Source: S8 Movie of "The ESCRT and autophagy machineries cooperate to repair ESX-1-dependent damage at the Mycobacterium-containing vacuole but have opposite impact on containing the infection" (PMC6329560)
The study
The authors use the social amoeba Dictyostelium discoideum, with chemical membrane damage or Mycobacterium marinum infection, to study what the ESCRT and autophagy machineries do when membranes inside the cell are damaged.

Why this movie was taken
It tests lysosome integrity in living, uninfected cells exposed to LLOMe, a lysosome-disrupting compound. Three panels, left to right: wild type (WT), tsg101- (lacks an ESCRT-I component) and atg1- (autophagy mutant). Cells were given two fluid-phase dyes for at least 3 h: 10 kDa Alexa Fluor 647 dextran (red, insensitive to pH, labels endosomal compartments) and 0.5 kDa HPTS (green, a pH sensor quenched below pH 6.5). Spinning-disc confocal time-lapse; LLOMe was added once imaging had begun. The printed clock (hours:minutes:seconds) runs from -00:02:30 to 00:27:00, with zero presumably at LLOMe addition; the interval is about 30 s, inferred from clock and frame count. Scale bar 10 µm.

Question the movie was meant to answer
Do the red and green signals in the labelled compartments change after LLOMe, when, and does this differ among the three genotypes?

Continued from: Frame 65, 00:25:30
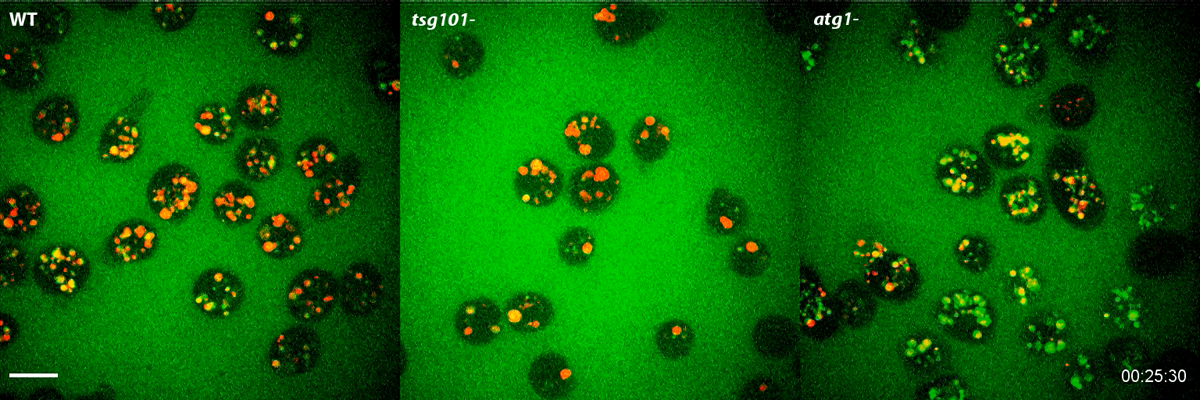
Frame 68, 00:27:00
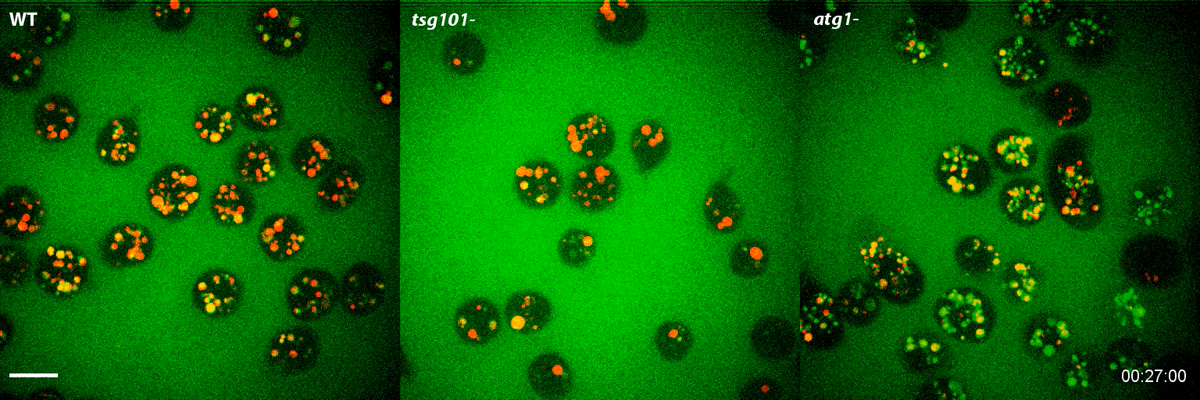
The lysosomes make no new collective change in this last interval, so the strains end in different states. The tsg101- population is back near its pre-LLOMe balance of HPTS and dextran, with only a few dual-label vesicles. WT recovery is incomplete: many vesicles still carry some HPTS with their dextran, unlike the well-quenched baseline, and individual dual-label vesicles come and go as they move through focus. Most atg1- lysosomes remain HPTS-bright, although the large motile cell and two sparsely filled ones keep mainly quenched puncta.

Overall, LLOMe neutralizes most lysosomes in all three strains, almost immediately in most mutant cells and cell by cell over several minutes in WT. Retained dextran and dark cytosol argue against widespread gross rupture. The later HPTS decline, sharp and nearly synchronous in tsg101- and then WT, fits resealing with renewed V-ATPase pumping better than gradual bleaching. HPTS seepage could mimic it, so the earlier tsg101- shift is not proof of better repair.

Two tsg101- cells become tapered and the WT protrusion mostly retracts, so the cells remain motile despite the damage.

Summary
Dictyostelium lysosomes stay acidic because V-ATPase pumping outpaces proton leak. HPTS is therefore quenched inside them, while dextran reports the compartments whatever their pH. Before LLOMe, most dextran-positive vesicles in all three strains are quenched. Around time zero, extra HPTS-bright puncta appear in atg1-. Large tsg101- vesicles gain HPTS by 30 s, and most atg1- cells by 1 min. WT cells switch one by one, many by 2 min and the last of the central group by 4.5 min. Over the first 7 min the vesicle area carrying dextran also grows, about fourfold in WT, as HPTS-rich vesicles come to carry both dyes. A neutralized plateau follows. Dextran stays in vesicles and the cytosol stays largely dark, so proton leak through small lesions, or luminal buffering by LLOMe, fits better than widespread rupture. HPTS then falls relative to dextran, sharply and in most cells at once: from about 11 to 13 min in tsg101-, reaching its pre-LLOMe balance by about 17 min, and from about 18 to 20.5 min in WT, incompletely. Most atg1- lysosomes remain HPTS-bright at 27 min. Cells often round up, but some keep crawling.

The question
The movie answers this partly. HPTS clearly rises inside vesicles after LLOMe in every strain (compare -00:02:30 with 00:01:00 and 00:07:00), while dextran remains compartmental. The genotypes differ in timing: WT lags tsg101- by about half a minute as a population and by minutes in its slowest cells (00:01:00 to 00:04:30), tsg101- shifts back toward dextran first (00:13:30 to 00:17:30), WT follows partially about 7 min later (00:21:30), and atg1- mostly does not (00:27:00). The abruptness of these falls and persistent HPTS in atg1- argue against uniform bleaching. WT Dictyostelium lysosomes are known to regain acidity within about 25 min of LLOMe (PMC10181826), and the cytosol gains no visible HPTS as vesicles dim. But LLOMe-treated lysosomes can also pass molecules below 10 kDa, so the movie cannot distinguish re-acidification from HPTS seepage and does not establish repair, or better repair in tsg101-. It shows one field per strain, without vehicle control, and LLOMe arrival may differ between panels.

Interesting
1. WT cells lose acidity one by one, touching neighbours differing by minutes, yet most shift back toward dextran within about 2.5 min of each other; tsg101- cells also shift back nearly together. Onset may depend on each cell's LLOMe uptake or V-ATPase capacity, and the later shift on something shared, such as LLOMe running down. I am fairly sure of the pattern, unsure of the cause. Test: track single cells while varying dose, replenishing or washing out LLOMe, and altering protease and V-ATPase activity.

2. One small atg1- cell keeps its dextran vesicles quenched after LLOMe while neighbours turn HPTS-bright, and a large motile atg1- cell stays mainly dextran-dominant. The first probably resisted damage rather than repaired it; for the second, resistance, recovery and HPTS loss all remain open. Confidence is fairly high for the contrast, low for the mechanism. Test: follow whole cells in 3D with a ratiometric pH dextran, then add a V-ATPase inhibitor; only acidic vesicles should neutralize.

3. Dextran-positive vesicles become larger and more numerous after LLOMe, most in WT and atg1-. A companion LLOMe movie of reporter-expressing cells shows a similar early dextran rise, so it is not peculiar to this field. Fusion, osmotic swelling, or more vesicles in focus as cells round up could do this; I am sure of the rise, unsure of the cause. Test: volumetric imaging, mixing of two separately loaded dextrans, and osmotic manipulation, with vehicle controls.

